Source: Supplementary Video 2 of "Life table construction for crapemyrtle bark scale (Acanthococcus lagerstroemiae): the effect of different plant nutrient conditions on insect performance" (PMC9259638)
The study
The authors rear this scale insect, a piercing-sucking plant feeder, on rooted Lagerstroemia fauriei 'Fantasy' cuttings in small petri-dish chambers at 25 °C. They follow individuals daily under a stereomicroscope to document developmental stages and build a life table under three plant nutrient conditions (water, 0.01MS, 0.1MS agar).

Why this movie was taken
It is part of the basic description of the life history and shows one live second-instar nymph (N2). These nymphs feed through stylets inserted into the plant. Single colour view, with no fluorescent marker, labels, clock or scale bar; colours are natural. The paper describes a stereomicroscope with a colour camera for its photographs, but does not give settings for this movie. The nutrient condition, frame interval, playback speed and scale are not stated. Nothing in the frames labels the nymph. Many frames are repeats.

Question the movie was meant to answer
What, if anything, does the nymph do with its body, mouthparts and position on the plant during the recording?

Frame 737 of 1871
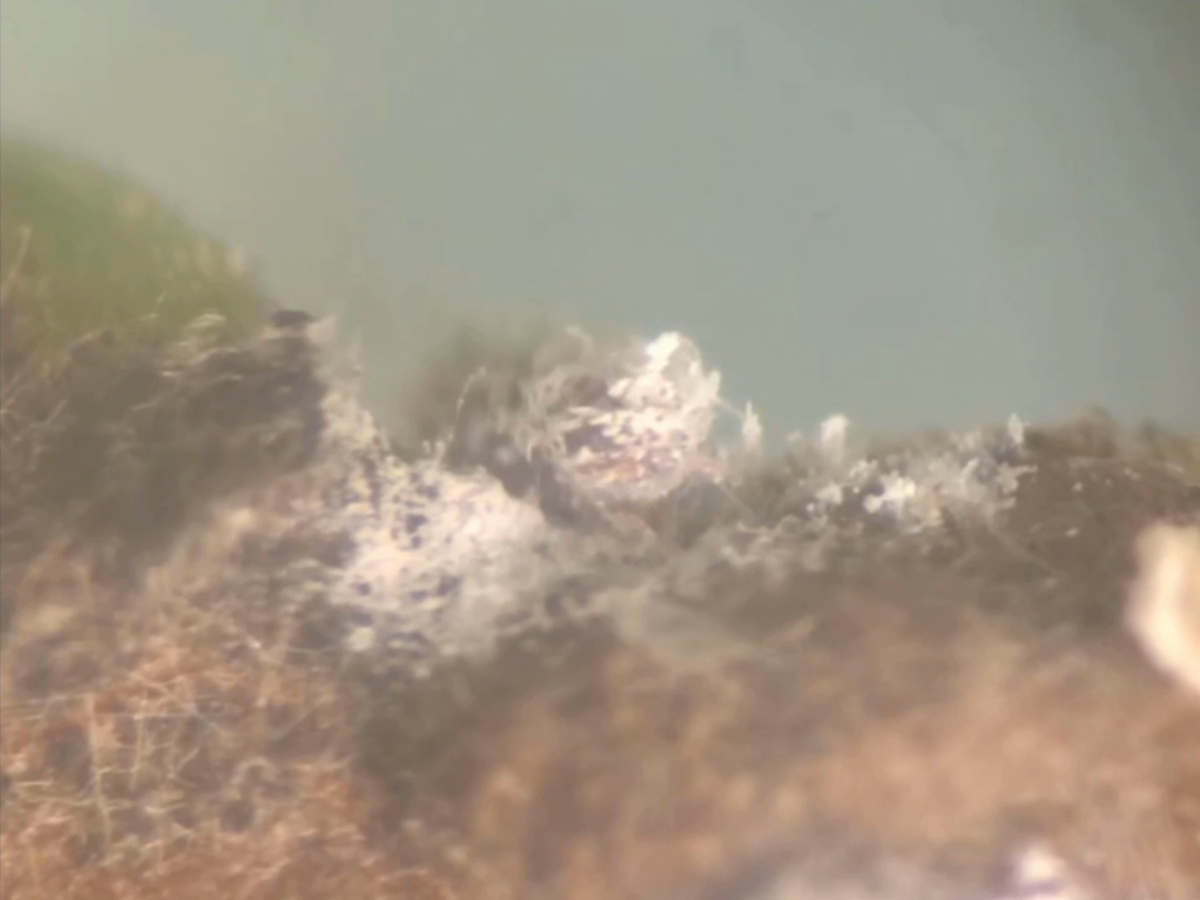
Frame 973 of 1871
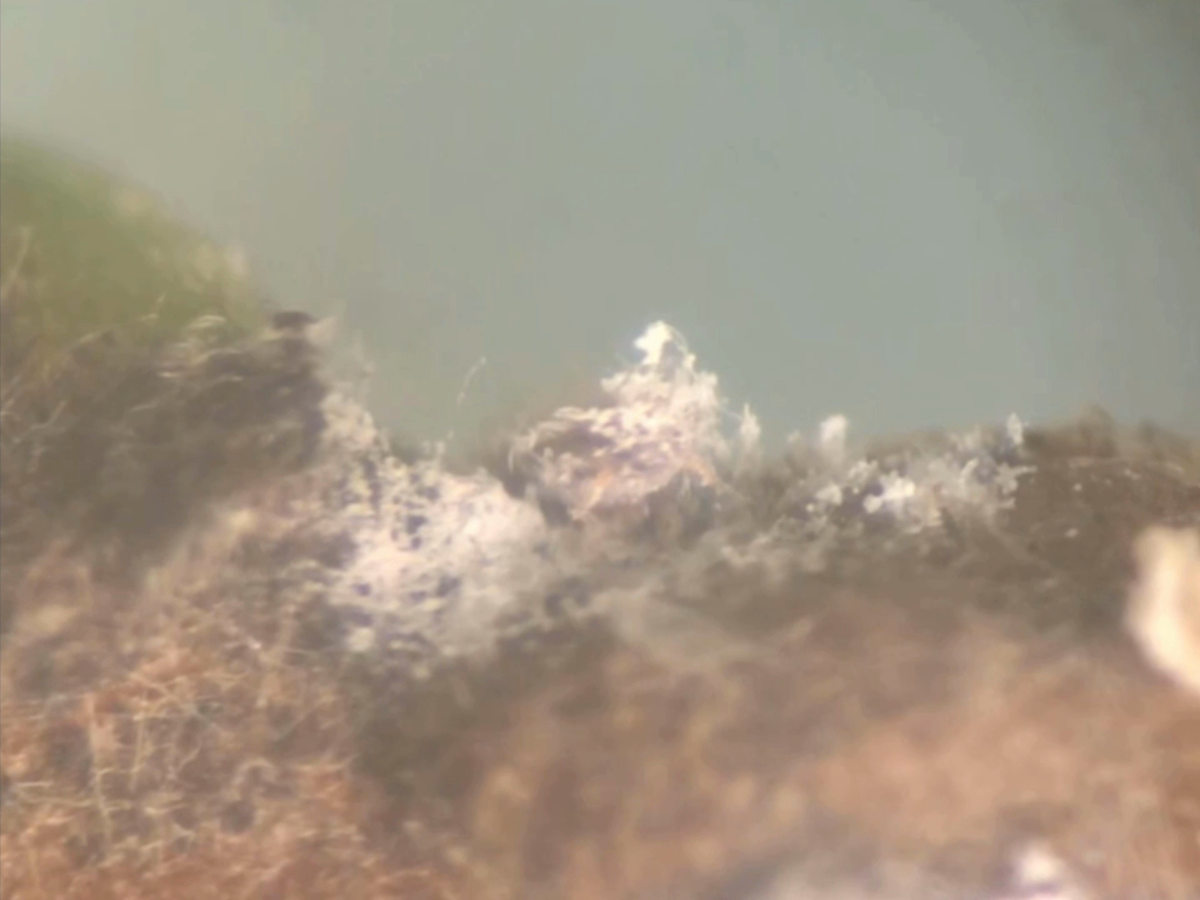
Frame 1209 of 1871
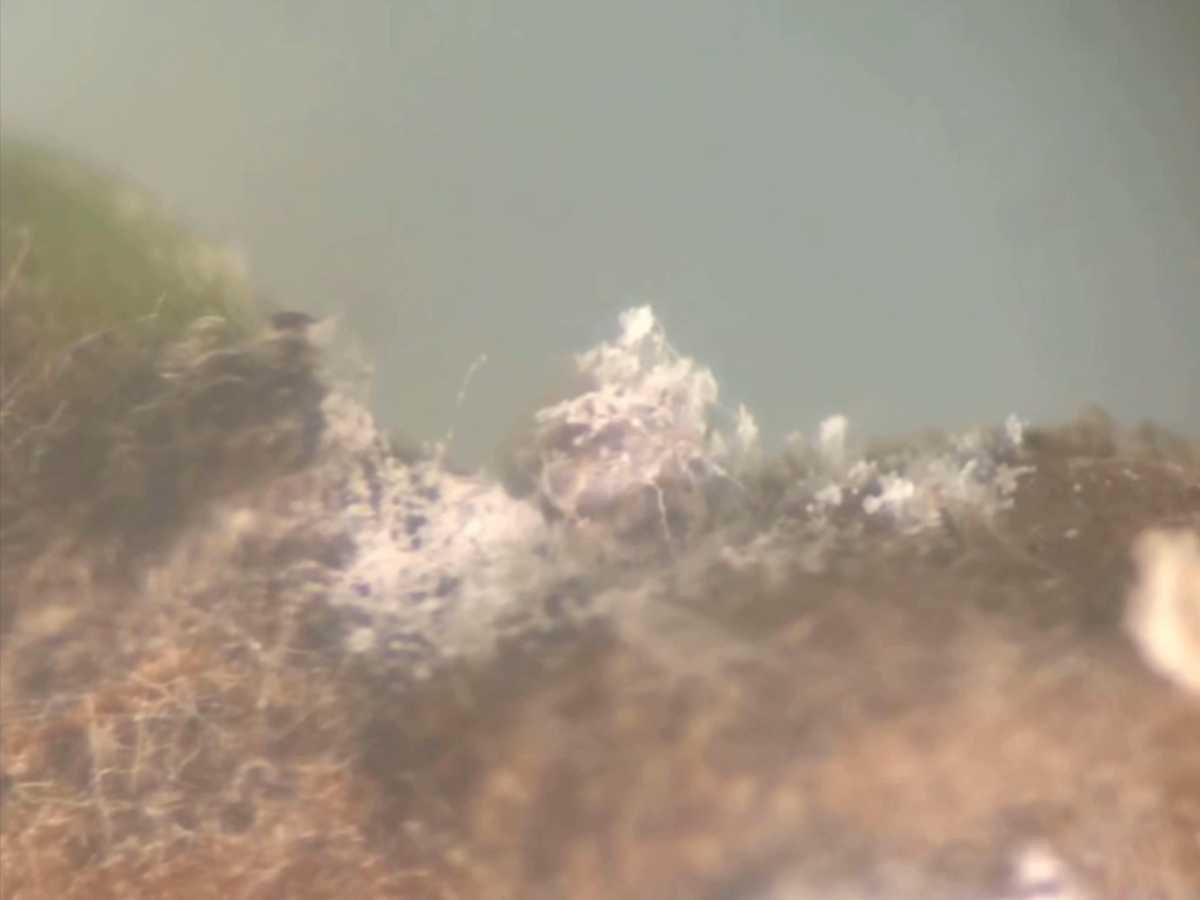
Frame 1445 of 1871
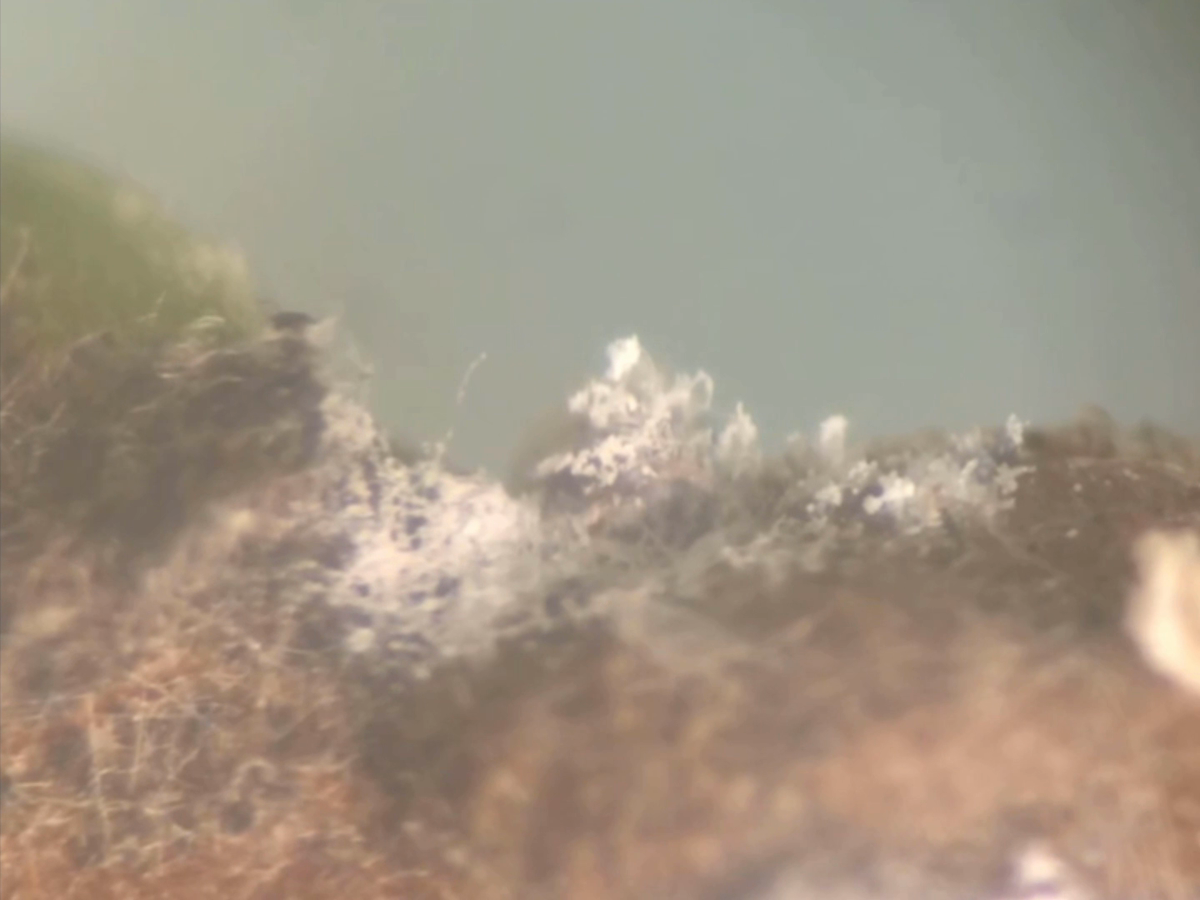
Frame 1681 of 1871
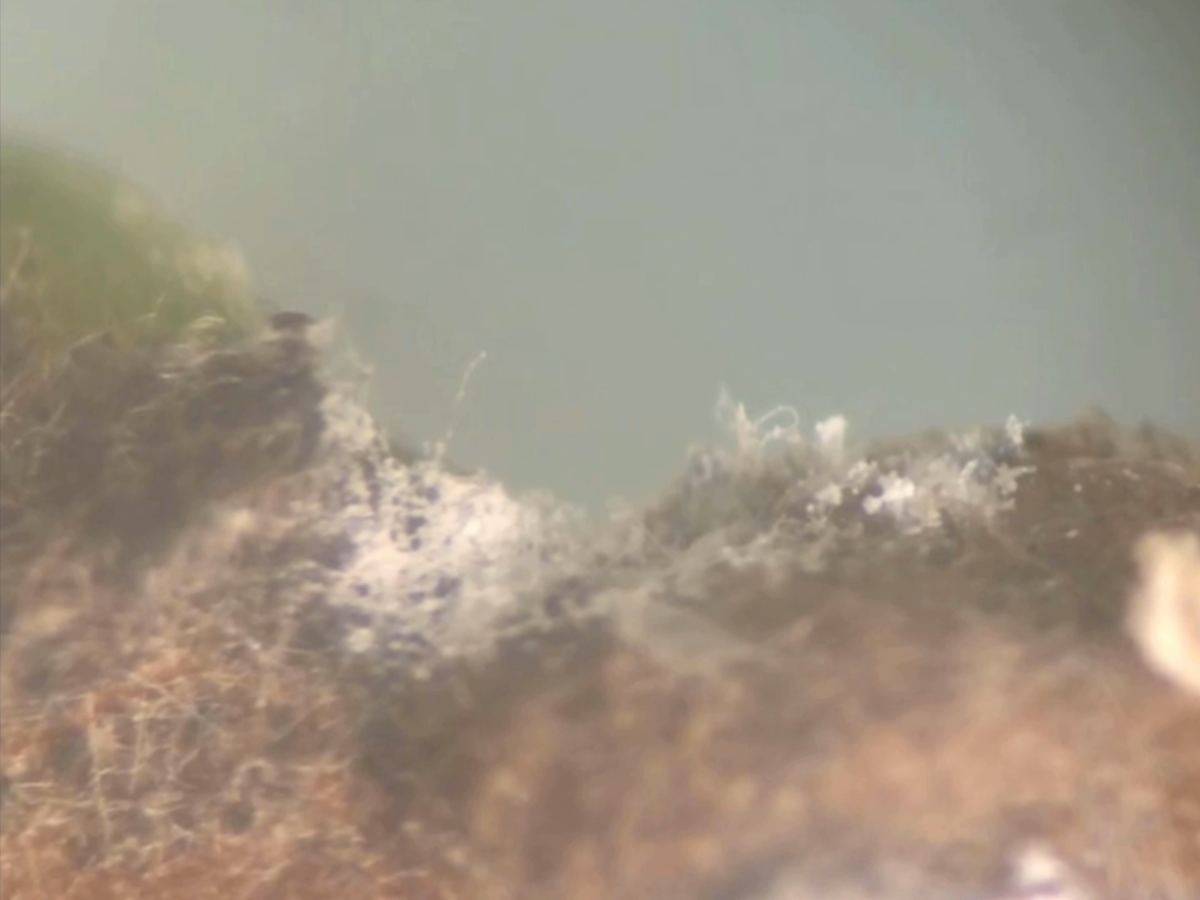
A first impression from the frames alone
Taut strand bearing a small bead: stylet bundle or wax tether. Seen: a fine pale strand runs nearly straight from body to bark at 1209, carries a bead-like thickening at 1228, and is not evident in the same place by 1281. It is the only visible candidate for the mouthparts in the movie. Inference: a bead on a stylet bundle could be saliva or sap, while a bead on wax could be a droplet, a clump or a kink. The paleness favours wax; the taut body-to-bark course leaves stylets possible. The authors' title, which mentions stylet retraction, gives context but does not identify this strand.

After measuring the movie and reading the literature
Beaded strand under a leaving scale insect
In one recording of one young scale insect, a thin pale strand with a brief bead links its raised underside to the bark before it walks off; it looks more like the wax threads around it than exposed mouthparts, but the movie cannot prove either.

One second-instar bark scale, filmed once, rocks on its feeding spot and then walks away. In mid-rocking a pale thread joins its raised underside to the bark. What the thread is made of cannot be tested on this file: there is no scale bar, polarised view or resolved mouthpart or wax pore.

The thread itself is real. It scores clearly in 10 of 10 distinct frames (1197-1233) and in 0 of 104 other frames, including 0 of 30 with the body edge at the same height. Its lower end stays almost still while its upper part swings with the body, so it looks held at the bark. It is kinked and shows no progressive shortening.

The bead is real but brief: 4 distinct frames (1221-1233), full-sized when first seen, not sliding. In the two frames before, a leg lies against the thread at about that height. A fleck or kink left by the leg would explain it, but this is one coincidence.

Wax is the better reading, at about 60%. A white tuft sits on the body edge where the thread later starts. The gap held no thread in 24 of 24 earlier frames at the same edge height, which is awkward for stylets already in the plant. All three other strands measured here match in width, and two strands away from any mouthpart carry similar thickenings. Video 5 shows knotted wax-like strands between a female and bark.

Several results go against it. If touching the bark made such threads, more should appear; only 1 of 19 low points of the body edge is followed by one, so I withdraw contact as evidence. The thread is brighter and creamier than the control strands. It hangs near the middle of the near end, where mouthparts could lie. Nothing remains on the vacated bark, which does not settle it either way.

Stylets therefore stay possible, at about 27%. The authors say this movie shows stylet retraction but point to no structure; a single appearance would suit a single withdrawal, and a labium or leg might have hidden the stylets earlier. Saliva droplets on sheaths formed in air are known in related insects, not shown here.

The other five movies show no comparable lift-off. Figure 1 already pictures filament wax on this stage; Figure 2 is survival curves. The first reader saw correctly and rightly left both options open, but the thread is not the only candidate in view and is probably ordinary. Higher magnification and polarised light on a nymph lifting off would decide.

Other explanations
(a) Exposed stylet bundle with a bead of saliva or sap (about 27%). For: bark-pinned course, near-midline position, rocking before departure, authors' title of stylet retraction, and the strand's singularity: it appears in only one episode although the body dips 19 times, which suits a single withdrawal at least as well as casual wax contact. Against: absent in 24 of 24 earlier frames at the same edge height (only explained if a labium or leg hid it); kinked; no labium; no shortening or tip withdrawal; bead full-sized in one step and not sliding in 4 of 4 frames. Not excluded. (b) Leg, antenna or seta edge-on (about 6%): leg and strand are separately resolved at 1201-1233 and the leg is about twice as wide and browner; confusion with the leg is possible at 1189-1193. (c) Plant hair or fungal thread caught on the body (about 6%): colour cannot separate it; not on the vacated bark. (d) Compression or focus artefact (about 1%): blocky artefacts occur at 1257 and 1305, but the strand persists in 10 distinct frames and the bead in 4.

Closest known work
Nearest: PMC9259638 (source, opened): same movie; reports stylet retraction in general and pictures filament wax on N2, but does not identify this strand. PMC9224517 (opened): electrical recordings of stylet penetration in the same species; no external view of stylets or beads in the passages read. PMC3634779 (opened): a mealybug, a soft scale and other hemipterans form saliva sheaths in air from stacked droplets; psyllid stylet bundle about 5 micrometres; makes a saliva bead conceivable but did not test this species. PMC4368535 (opened): psyllid nymph wax bundles and curls; a different family. PMC11099121 (opened): wax filaments and plant secretions form pellets on mealybug legs; no strands to the plant. What is left as new: only the description of one beaded body-to-bark strand in this species, of unproven material. No paper found describes it; the search covered open titles and abstracts only.

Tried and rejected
Contact-makes-strand: tested with body-edge height; 1 of 19 low points precedes a strand, so no longer used as support (the edge measure is a brightness threshold, crude after 1250 when the pose changes). Hidden-by-body-height: rejected for the period before (0 of 24 frames at the same height), weakly tested after (0 of 6). Straight-line reading: rejected, small kinks. 'Only visible candidate' claim: weakened, other pale strands join body and bark at 1077-1433. Bead sliding: not seen, but only 4 frames. Slack strand left on the bark: none at the vacated site in the mean of 1641-1861, so the first reader's stated refuter for stylets is not met; wax that broke or went with the insect would look the same. Clear dorsal pore origin: not resolved, so that refuter is not met either. Colour: strand about (192,175,160), loop greyer (183,185,173); this mismatch goes mildly against wax but backgrounds differ. Absolute size: no scale bar, not attempted. Tracing above y about 484 runs into body wax and was not used for length.

